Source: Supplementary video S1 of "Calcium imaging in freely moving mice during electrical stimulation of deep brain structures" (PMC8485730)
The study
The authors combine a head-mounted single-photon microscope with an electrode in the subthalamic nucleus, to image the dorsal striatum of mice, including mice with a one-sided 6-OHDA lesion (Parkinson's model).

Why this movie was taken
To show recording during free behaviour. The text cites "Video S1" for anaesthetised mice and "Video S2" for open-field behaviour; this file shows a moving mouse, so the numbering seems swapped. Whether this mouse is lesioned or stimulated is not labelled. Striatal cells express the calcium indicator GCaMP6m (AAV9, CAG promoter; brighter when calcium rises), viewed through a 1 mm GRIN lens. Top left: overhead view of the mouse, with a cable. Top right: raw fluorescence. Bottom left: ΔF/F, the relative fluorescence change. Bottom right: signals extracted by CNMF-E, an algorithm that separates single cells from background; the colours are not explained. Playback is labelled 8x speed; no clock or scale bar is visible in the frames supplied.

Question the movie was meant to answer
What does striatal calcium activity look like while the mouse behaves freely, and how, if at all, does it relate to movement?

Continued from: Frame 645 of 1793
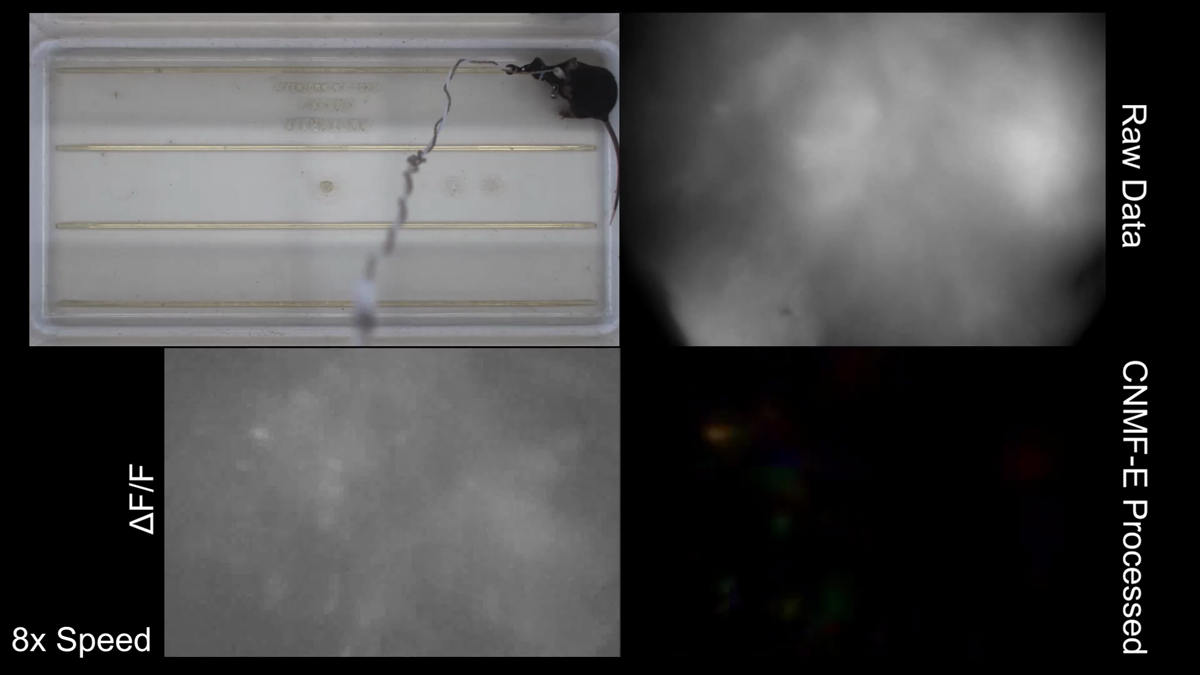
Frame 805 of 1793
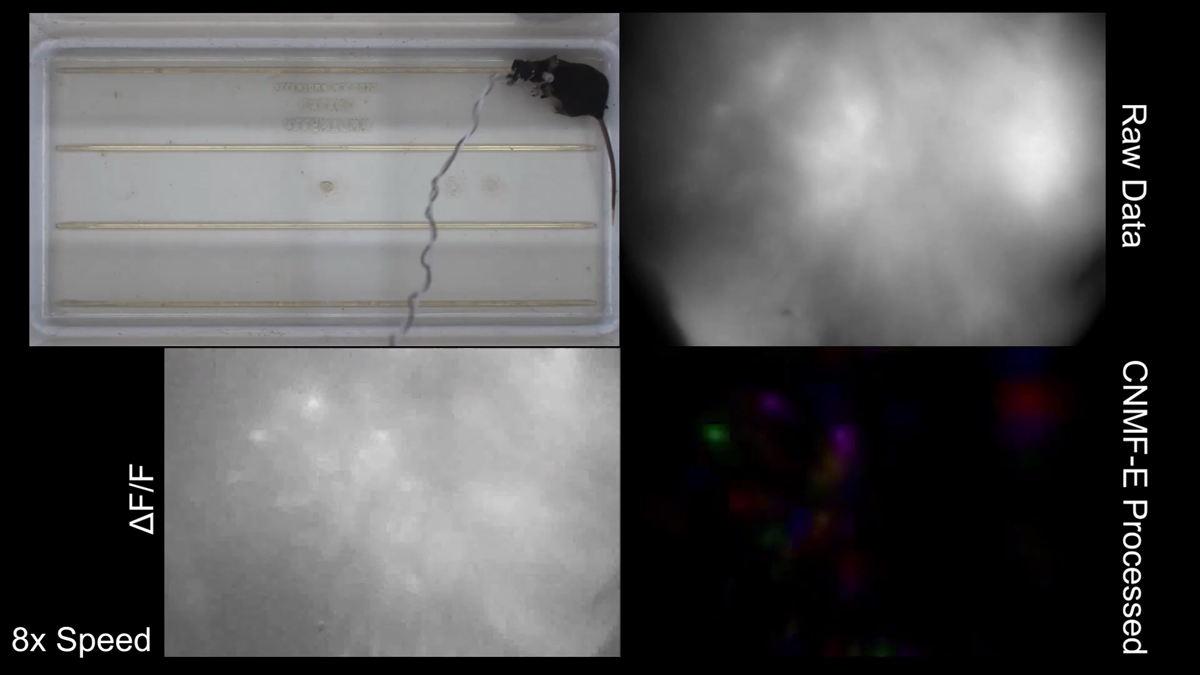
The striatum falls almost silent again, then stays broadly active through a whole tour of the cage and ends in the strongest shared rise here. The swing I linked to preparing to move was not promptly followed by a run: the mouse stays put while ΔF/F sinks to its lowest so far. One further short rise comes with another head swing off the end wall, again without departure.

ΔF/F climbs as the mouse finally turns out of the corner and never returns to its resting level along both long walls and both end walls, with peaks at the far corner and after the return crossing. Different CNMF-E groups take over in turn, so cortical and thalamic input probably keeps the network engaged while changing which spiny neurons fire. Wall-following is therefore not always weak, as I suggested before.

The final rise comes in the corner as the mouse swings to face along the long wall. Many cell-sized spots brighten, one matching the early cell from the previous swing, suggesting that a spiny neuron can be re-recruited in a similar context. Yet it was dark in nearly the same pose mid-pause, so recent action or changing input probably matters more than posture. The glow is broad, so neuropil probably contributes.

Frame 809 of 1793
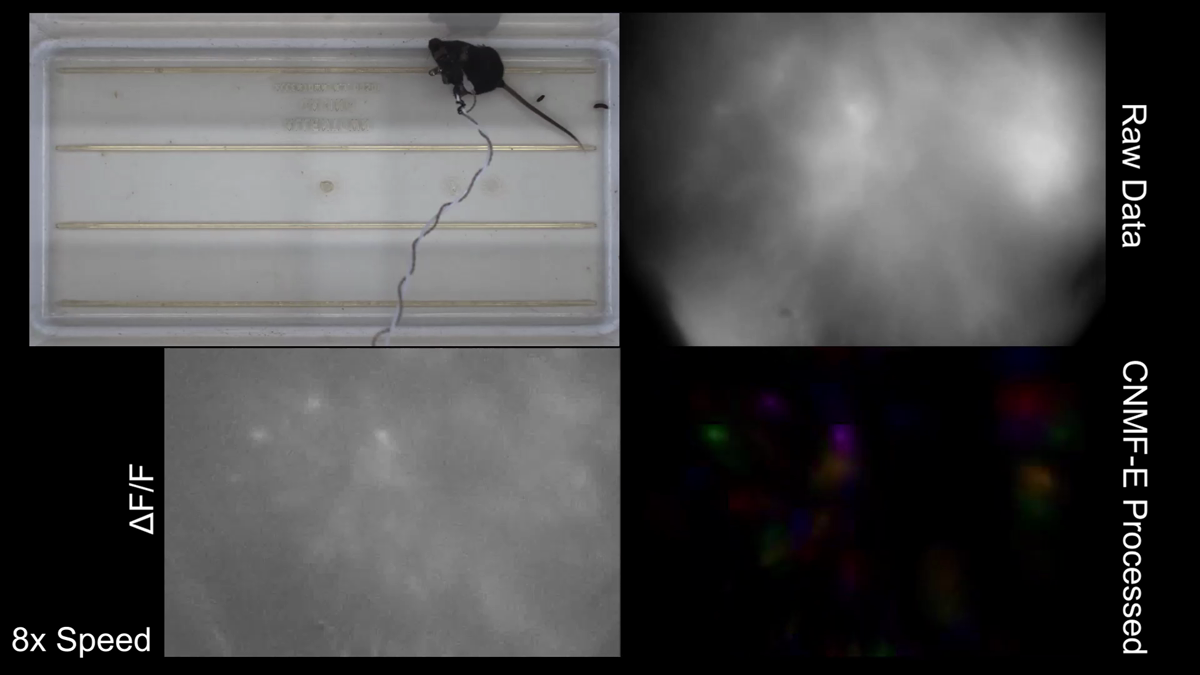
The striatum loses its shared signal as the mouse leaves the corner along the long wall, while a few cells stay active. Most of the ΔF/F fall comes in the first half of the interval, yet three compact cells remain distinct in the same places. One dims and the most central stays prominent. CNMF-E also shows lateral sources that were dark now strengthening, so the active ensemble is changing rather than shutting off. Cortical and thalamic drive probably becomes narrower once the mouse has set off, although cells that merely persist may be showing indicator decay.

The previous rise may therefore have belonged to preparing or starting this departure, not to resting in the corner. At ordinary playback rates, however, the glow drops in about a second or less, whereas cell-sized signals in this recording usually take about 15 frames to fade. I may thus have credited too much of that peak to neuropil calcium: a small focus change during movement could contribute, although the cells' stable positions argue against a large sideways shift.

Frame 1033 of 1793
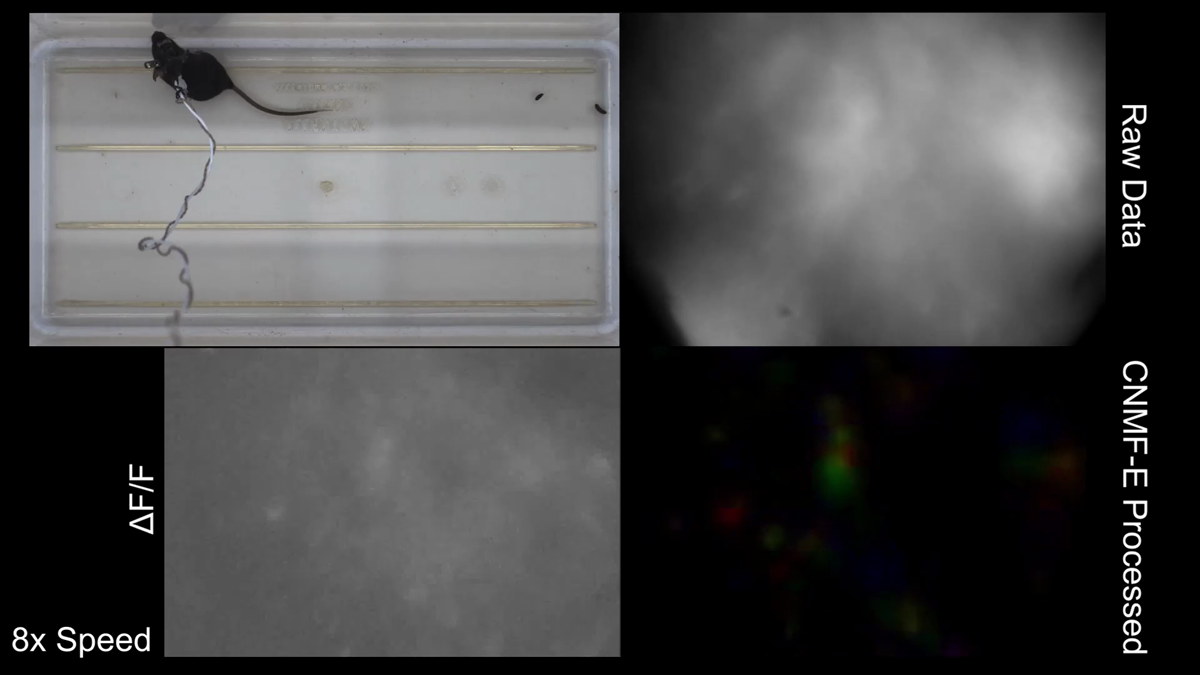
The striatum stays moderately active through another tour, goes quiet during a long corner pause, then builds through several shared rises. Sources are still plentiful when the mouse reaches the far corner; they thin only after it has returned and stopped with its head to the end wall. As it then moves along that wall and back, a small cluster of cells becomes distinct. When it has turned toward the corner, ΔF/F rises strongly, joined by many compact spots and a large lateral CNMF-E source. Cortical and thalamic input probably recruits a few spiny neurons first, then a wider ensemble.

The largest glow of this stretch comes next, when the mouse presses up against the end wall at the following corner, probably rearing. It peaks again as the mouse turns out and runs across the open floor, where extracted sources are strongest and a different lateral group has joined. Wall contact, turning and crossing thus each accompany broad recruitment, with partly different cells. The field-edge streak is clearer before the first strong rise than during it, so the focus change I suspected last time is unlikely to be the whole explanation here.

As the mouse sets off along the long wall, the glow falls to a middling level above rest and a central group persists.

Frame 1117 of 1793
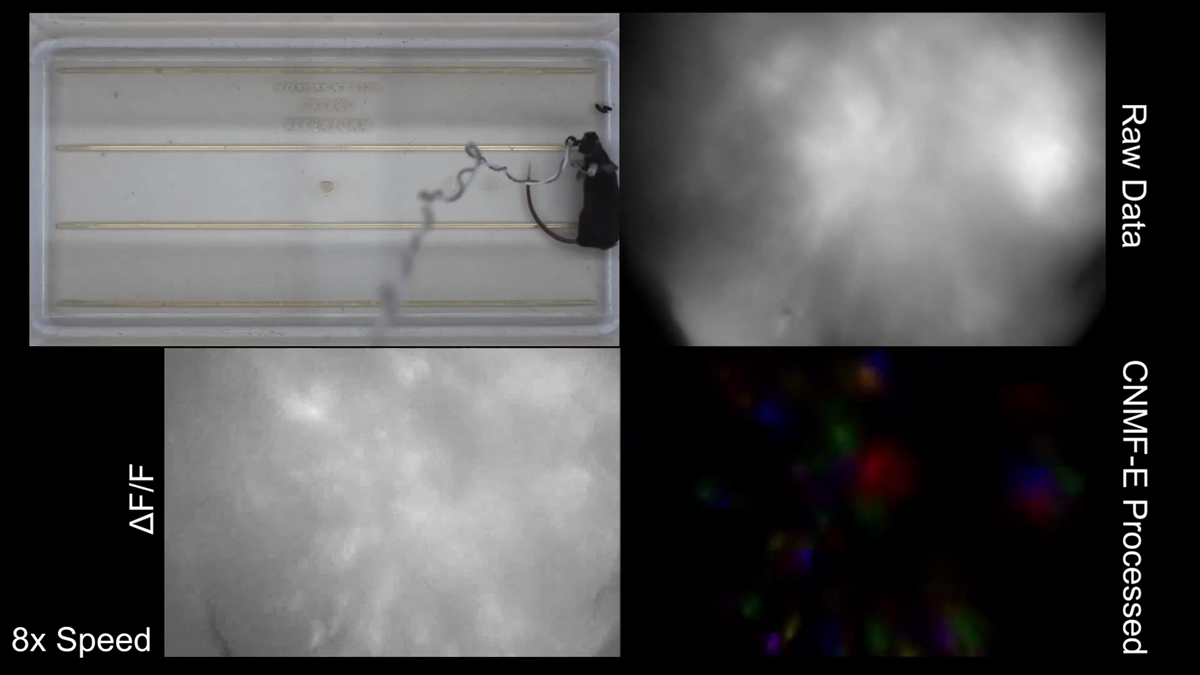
The striatum winds down from moderate activity as the mouse finishes its lap, then produces its largest shared rise here during a double reversal on the end wall. During the run along the long wall, a lateral CNMF-E source strengthens as the central group persists, but both fade as the mouse pauses in the corner and climbs the end wall. In the next corner, one compact cell brightens alone in ΔF/F, matched by a single source, in the same place as the central cell that stood out at an earlier departure. ΔF/F then jumps as the mouse turns and runs head-first back down the end wall, with many scattered sources joining. It turns again, facing the wall, and ΔF/F peaks as it heads back up toward the corner.

Nearly the same place and heading was almost dark shortly before, so posture cannot explain the peak. Cortical and thalamic input probably recruited a wider spiny-neuron ensemble for the fast turns. The brightest ΔF/F patch matches only a weak source, and an edge streak reappears, so neuropil or focus change probably enlarges the peak. As before, one early cell cannot establish that striatum leads movement, particularly as this cell also fires at other times.

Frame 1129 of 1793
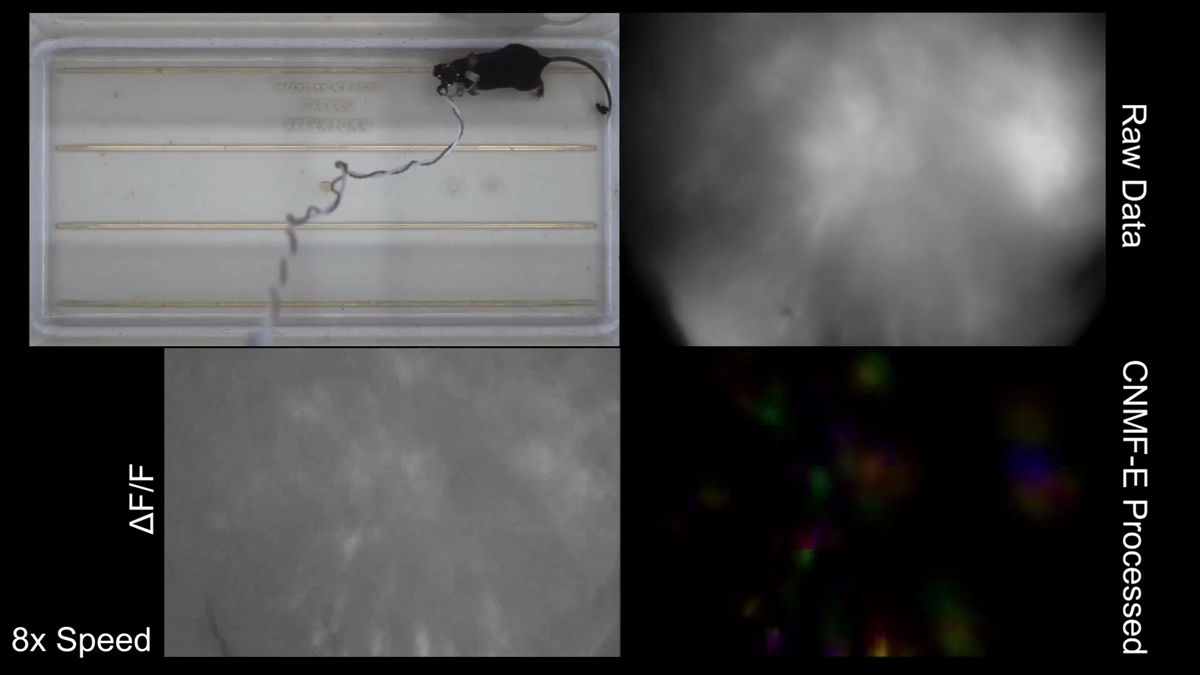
The striatum loses most of its shared signal as the mouse finishes its double reversal, rounds the corner and sets off along the long wall, while cell-sized signals fade more slowly. ΔF/F starts to fall on the way up to the corner and drops most during the turn out of it. Two responses still grow meanwhile: a compact central source appears and the lateral CNMF-E source strengthens, matching a ΔF/F patch that outlasts the glow. Cortical and thalamic input probably reaches these spiny neurons anew during the turn. Most of the other sources were already lit and now decline, which slow indicator decay can explain without continued firing. When the mouse briefly draws its head back and curls inward, the glow does not recover.

The peak belonged to the reversal on the end wall, and this corner turn adds little, so one turn is not equivalent to another; speed or the abrupt change of direction may matter. The glow falls somewhat faster than the cells do, so neuropil, out-of-focus fluorescence or focus probably made up part of it. The edge streak hardly changes while the glow falls, so tissue shift is not driving the decline.

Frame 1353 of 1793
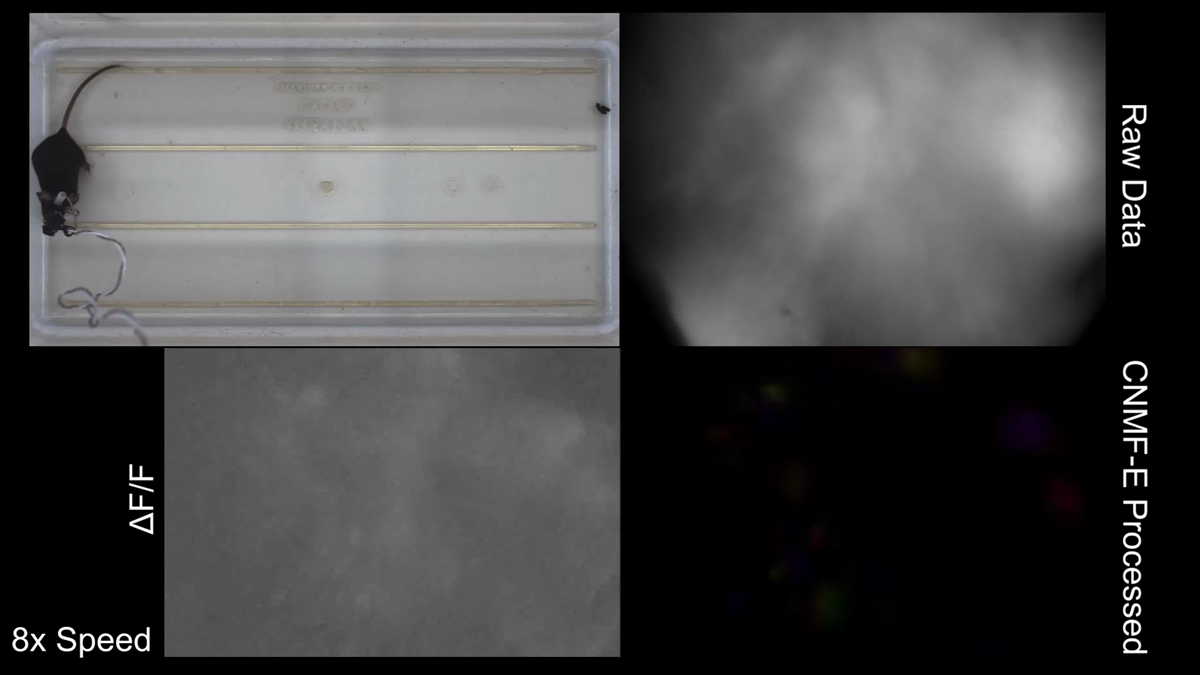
The striatum stays mostly subdued through another lap that includes a long stop, with small groups of cells taking turns. A brief shared rise accompanies arrival at the far corner. Many CNMF-E sources persist along the second long wall, then fade as the mouse stops in the next corner and lingers there and low on the end wall, where only weak, changing sources appear. A modest rise comes as it reaches the top of the end wall. Once it has turned onto the next long wall, a compact central source dominates, with a matching ΔF/F spot, and then fades while the mouse advances slowly. Short small rises follow toward the far corner, and nearly everything is dim on the opposite end wall.

This corner turn recruits fewer cells than the last one, but that turn inherited signal from the abrupt reversal before it, so the two are not a clean comparison. Cortical and thalamic drive is probably weaker while the mouse loiters or moves slowly. The strong central source argues against bleaching alone, and the resting brightness has not declined. The constant lap direction cannot be read as lesion-induced turning, because wall-following would also produce it.

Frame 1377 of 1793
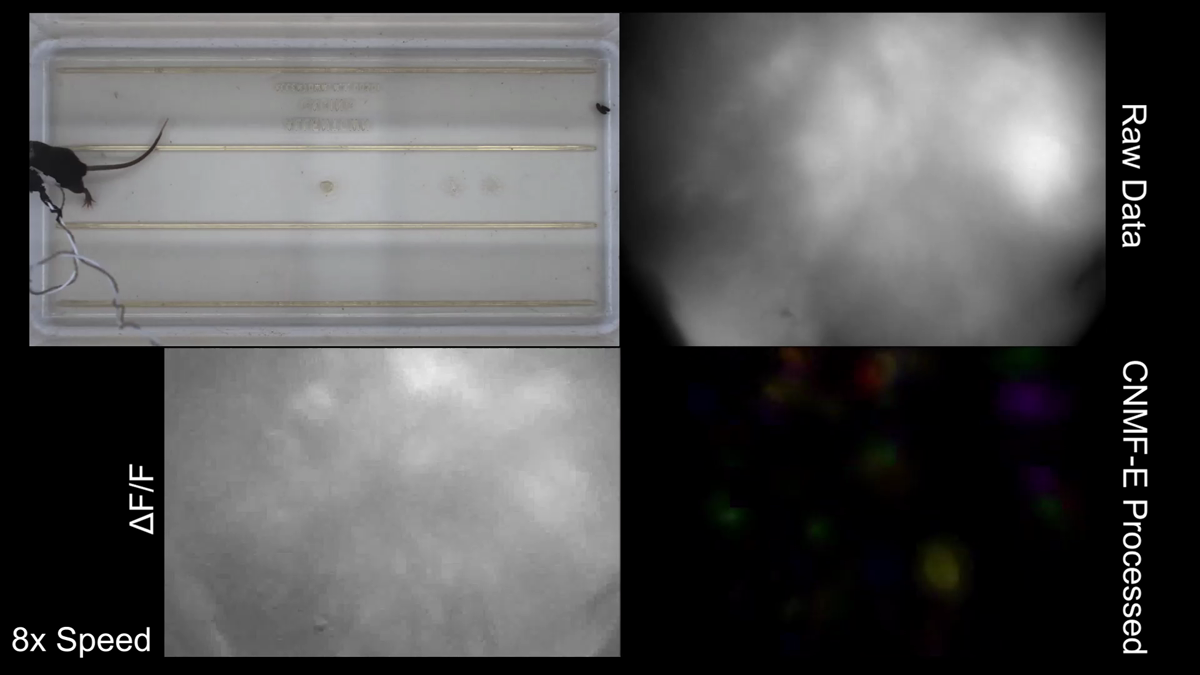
The striatum moves from near silence to a widespread calcium rise as the mouse turns to face the end wall and probably rears against it, its forequarters overlapping the rim. While the mouse only angles its head away from the wall, ΔF/F sinks further. The wall-facing posture is already visible when just a few CNMF-E sources have strengthened, so movement precedes the main rise, although indicator lag could hide earlier firing.

The increase then builds in stages: a diffuse oblique band first, next compact ΔF/F spots with many new extracted sources, and finally broad patches. Cortical and thalamic input probably recruits successive spiny-neuron groups as the mouse raises and supports its body. The band outpaces its sources and the raw image brightens broadly, so neuropil, or focus change during such vertical movement, probably contributes.

My emphasis on turning and starting runs was too narrow: vigorous exploration in place may also engage this network. The strong response further weakens bleaching as an explanation for the quiet lap.

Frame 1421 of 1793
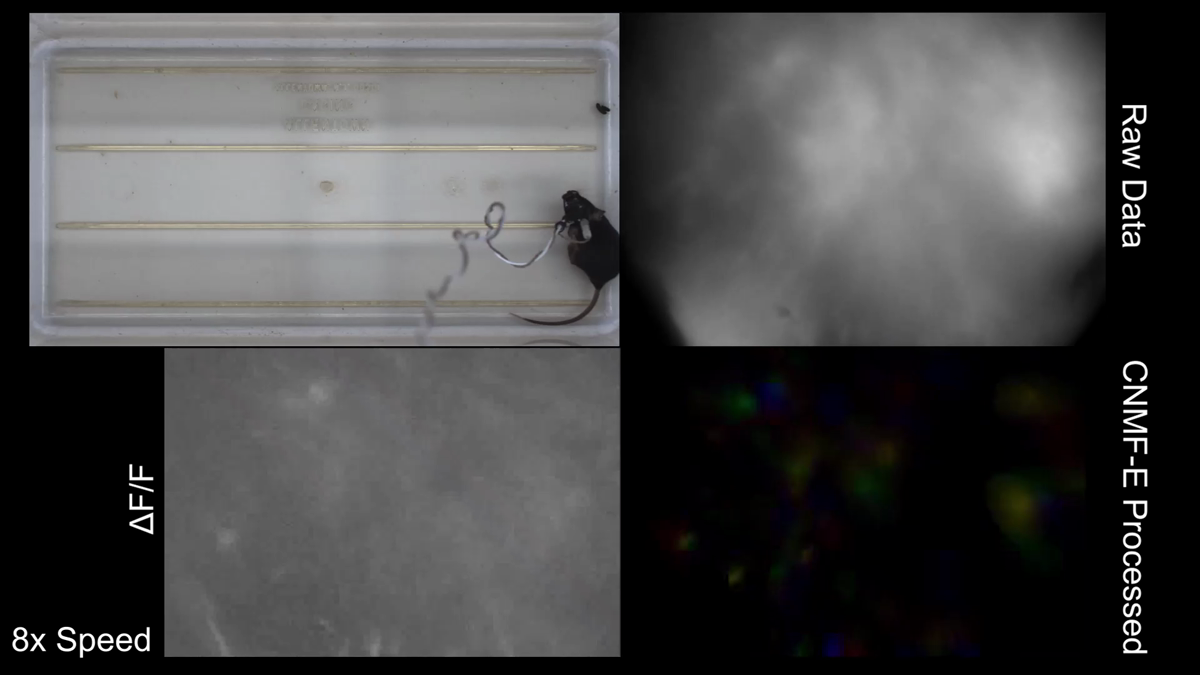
The striatum sustains the shared activity that began during the probable rear through a run to the opposite end, then quiets as the mouse reaches the far corner and turns back. The glow peaks as the mouse pushes off the wall; a lateral CNMF-E source and an elongated central group strengthen together, matching bright ΔF/F patches. The mouse starts along the long wall, then cuts across the open floor to the far end wall, where another central group peaks. The elongated group fades along the usual decay during the run, but the lateral group holds its level, so cortical and thalamic input probably keeps re-driving some spiny neurons while adding others.

This repeats the strong activity of earlier runs across open floor, perhaps because such runs are fast, follow vigorous exploration or leave the shelter of the wall. Conversely, the reversal at the corner coincides with falling glow and sources, leaving two compact cells distinct, so turning again fails to guarantee recruitment. The edge streak is absent at the peak and clear once the glow is gone, so tissue shift explains the peak poorly, though neuropil probably contributes.

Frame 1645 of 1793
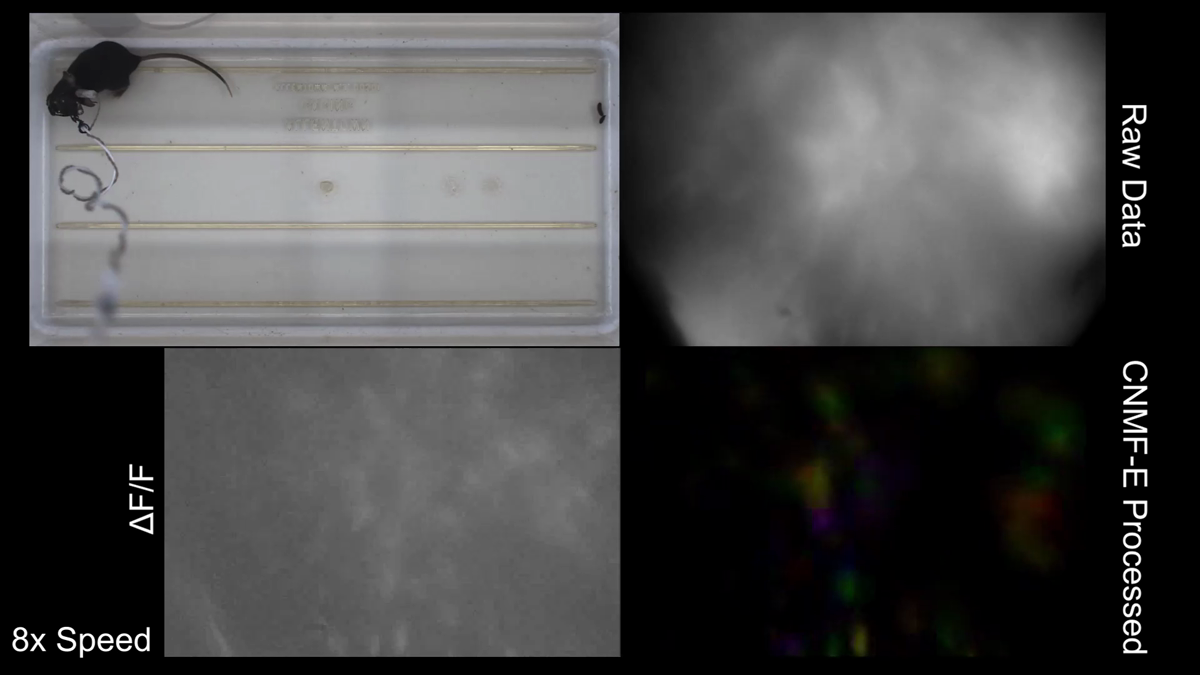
The striatum produces a new shared rise as the mouse presses against the end wall at the corner, falls almost silent during a long rest, then regains strong activity when it travels again. The mouse probably rears against the end wall, then curls inward; many CNMF-E sources, including a large new lateral group, light up and then fade as it settles. Cortical and thalamic drive to spiny neurons probably wanes there: ΔF/F reaches the lowest level of the recording so far, broken only by a few cells, including the compact cell seen in earlier corners.

Activity returns before the mouse has left. Small shifts of the head bring modest rises, and ΔF/F is clearly raised as it turns to go. It stays raised along the long wall to the far corner, then settles to a middling level on the opposite end wall. The strongest rise of this trip comes when the mouse abruptly turns at the next corner and cuts back across the floor, with strong central and lateral sources. Back in the first corner the glow falls quickly while those sources linger, as slow indicator decay predicts. The edge streak is clear on the end wall while the glow is modest, so tissue shift and the shared signal separate again.

